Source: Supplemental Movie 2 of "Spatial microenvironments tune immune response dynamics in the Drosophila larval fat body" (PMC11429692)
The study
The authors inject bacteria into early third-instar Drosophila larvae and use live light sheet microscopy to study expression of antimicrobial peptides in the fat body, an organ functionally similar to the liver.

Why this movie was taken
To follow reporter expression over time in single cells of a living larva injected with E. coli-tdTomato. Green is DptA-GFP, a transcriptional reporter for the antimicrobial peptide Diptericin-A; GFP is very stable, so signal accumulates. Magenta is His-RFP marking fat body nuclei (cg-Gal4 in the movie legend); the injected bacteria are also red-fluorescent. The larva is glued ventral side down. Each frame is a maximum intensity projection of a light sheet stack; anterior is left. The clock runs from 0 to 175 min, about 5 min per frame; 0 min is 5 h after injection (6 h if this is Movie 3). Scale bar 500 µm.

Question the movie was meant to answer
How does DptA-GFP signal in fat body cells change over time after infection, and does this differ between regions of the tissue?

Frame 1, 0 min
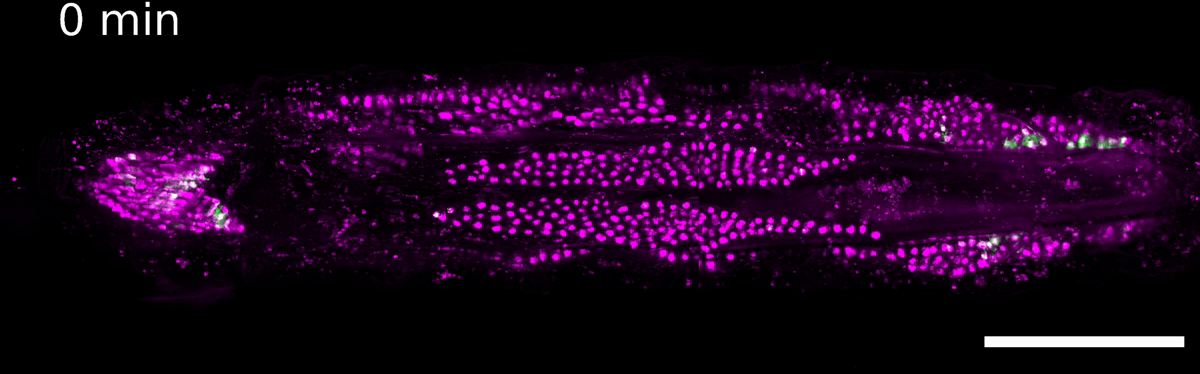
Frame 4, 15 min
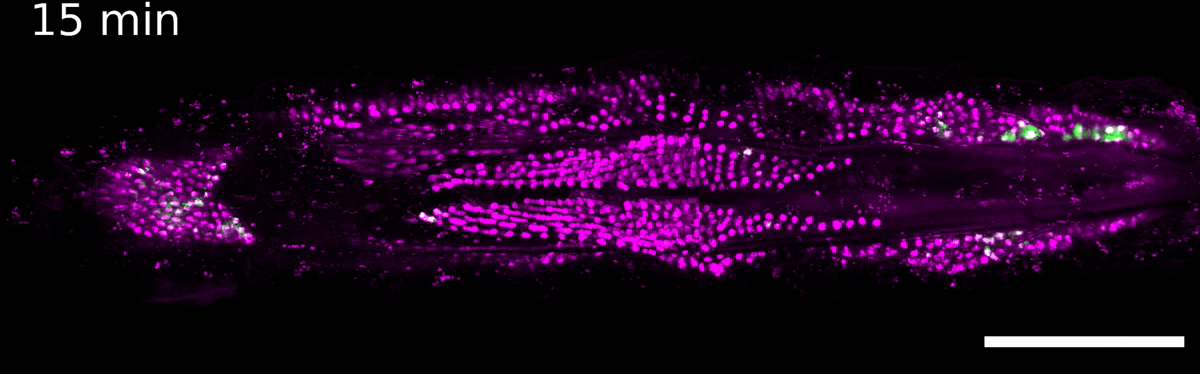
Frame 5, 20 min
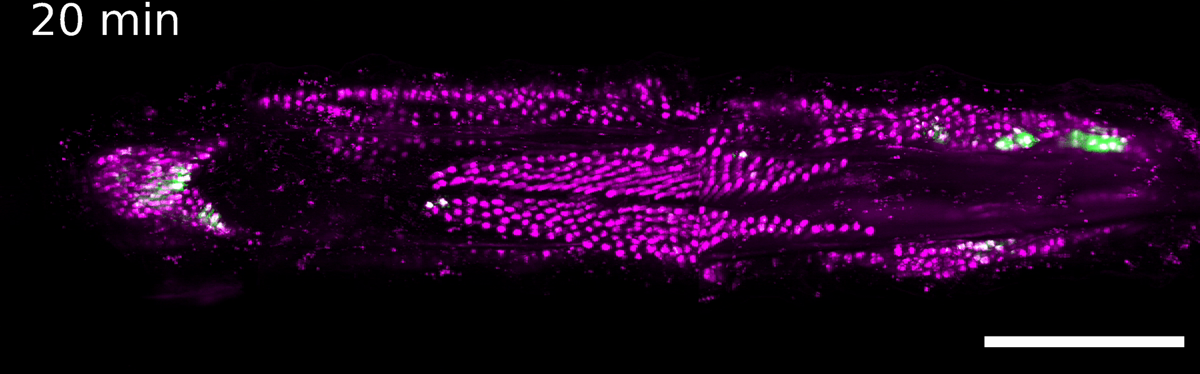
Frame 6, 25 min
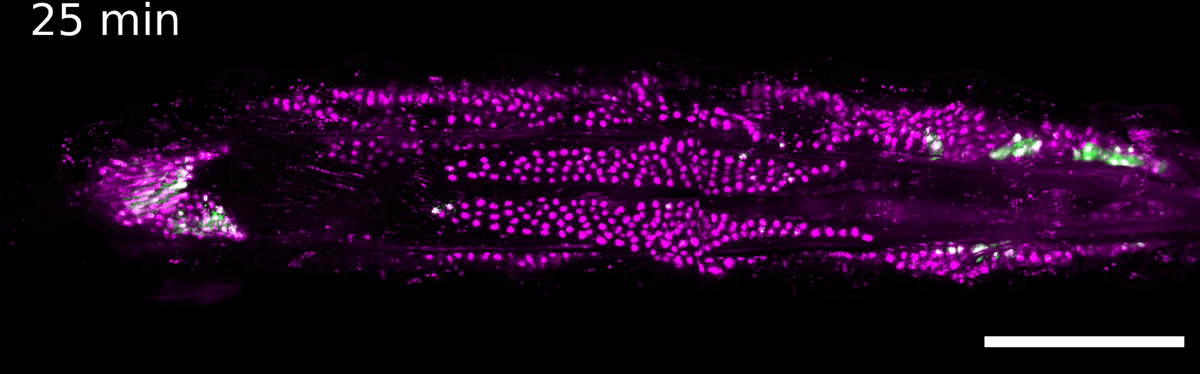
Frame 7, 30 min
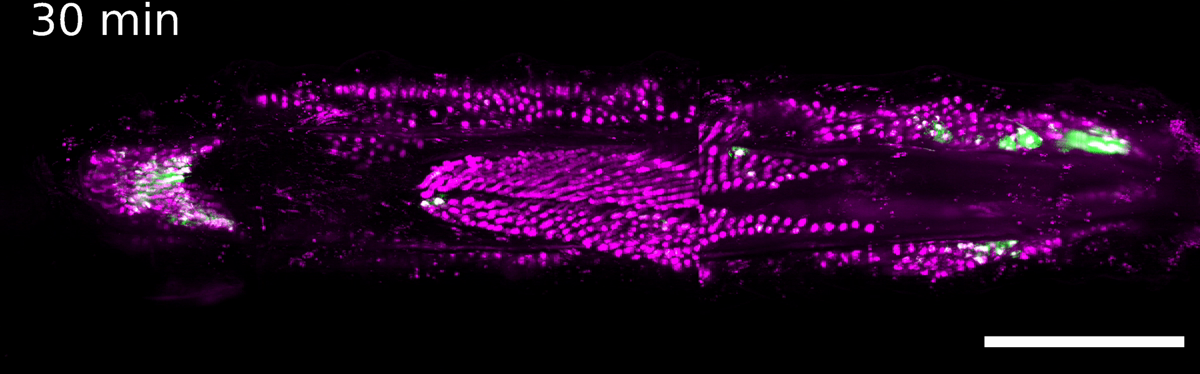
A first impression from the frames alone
The two far ends of one organ respond first, while the middle lags and stays mosaic. Frames: DptA-GFP is already visible in the anterior cluster and posterior lateral lobes at 0 min, when about 2% of central nuclei are positive. The anterior cluster becomes nearly uniform, whereas the central lobes level off near 60% positive from about 130 min. No front of activation travels from the ends into the middle; central responders arise at one tip, mid-body and rear. Known: hemolymph bathes all these regions. Inference: regions probably differ in Imd sensitivity, reporter output or local ligand supply. Earlier onset and faster accumulation are not separated, because detection depends on both.

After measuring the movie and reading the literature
Fat body ends respond before the middle
After bacteria are injected into a fly larva, the front and rear of its fat body switch on an antimicrobial gene reporter sooner and more strongly than the middle, which stays patchy; this is a real pattern and is the main result of the source paper.

Injected bacteria reach hemolymph that bathes the whole larval fat body, yet the organ does not answer evenly. At the start of this movie 30% of nuclei in the anterior cluster and 30% in the posterior lobes carry visible DptA-GFP, against 2% in the central lobes and none in the upper lateral band. Near the end the values are 84%, 75%, 59% and 37%. The observation is real and repeats in the second time-lapse larva, 2 of 2, where the end difference is mainly anterior. A third larva at 24 h looks the same by eye. Two qualifications apply. The anterior looks uniform partly because green is clipped, and the central '60%' moves from 69% to 36% with threshold. The levelling-off in displayed values holds.

No inward-moving front is seen in this larva, but timing in the second is graded toward the centre, so 'no front' rests on one larva.

The cause is not visible in the movies. The paper that made them reports the pattern and tests it. Its abstract states rapid expression in anterior and posterior lobes; Figure 3 tracks 227 cells in these two movies and gives anterior rates about twice those of the middle; Figure 1 shows the U-shape over 12 partial responders and no mock signal. Individual larvae vary, and complete responders are uniform. The first reader's refuting tests were effectively done: a membrane marker is mostly uniform, receptor overexpression reproduces the pattern, active Imd leaves the dorsal middle dark, and neither injection site nor heartbeat sets it. Ligand supply alone is therefore disfavoured; a preset difference downstream of receptor activation is best supported.

One loose end remains. The authors favour rate over delay, and I found no regional onset times. Raw intensities and earlier imaging would be needed to decide; neither is available. In the second larva I compared cells of equal peak slope. Middle cells began to rise later in 4 of 5 comparisons, by 13 to 31 min; the fifth, fast posterior cells, was not significant. Middle slope in the first half hour was 7% of peak, against 44% anterior and 40% posterior. About a fifth of middle cells were not late, and the main movie is too saturated to repeat the test. This suggests an added delay in one larva and no more. A short-lived or MS2 DptA reporter imaged from injection would decide. The reported finding itself is not new.

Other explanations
1. Local ligand or bacterial supply alone, about 5%. For: flow and bacteria are mildly U-shaped. Against: injection site and heartbeat do not set the pattern; receptor overexpression gives it without injected bacteria.
2. Optics, thickness or display scaling as sole cause, about 3%. For: saturation and out-of-focus glow at the ends. Against: neighbouring middle cells differ strongly; complete responders and the membrane marker are broadly uniform.
3. Wave spreading from the ends, about 2%. For: inward-graded timing in media-2. Against: no order in the main movie, and isolated early middle cells at 0 min.
4. Delay with equal rates. Against: median peak slopes differ, 2.6 anterior, 1.7 middle, 1.5 posterior, and so do rates in Fig. 3C. Note that posterior was not faster than middle in my Movie 2 cells, unlike the paper's pooled 60%; I excluded near-saturated cells, which removes the brightest. Delay added to rate is open.

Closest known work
PMC11429692 (source preprint, opened): the same finding from the same movies, plus mechanism tests; it differs in favouring rate over delay, which the first reader left open. PMC12885378 (PLoS Genetics version, passages opened): same result and wording; cites earlier work on Dpt variation between neighbouring cells and anterior-posterior gradients (those papers not opened). Left as new after these: only the possible regional onset delay. PMC3671248 (ecdysone and PGRP-LC) is a reference-list lead, not opened. Searches 22-24, 29, 30 and 34 returned nothing closer.

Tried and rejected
Linear extrapolation of regional quantiles gave a middle lag of about 40-60 min; not relied on, because a convex common rise would mimic delay. The half-time comparison could be mimicked by an earlier plateau and was replaced by slope-matched onset. Single-cell tracking in the main movie failed for most anterior cells. media-6 and media-9 were no use as reporter controls. The stricter filter in a check stopped with an error at the lateral lobes, where no cell remained; comparisons before it were complete.

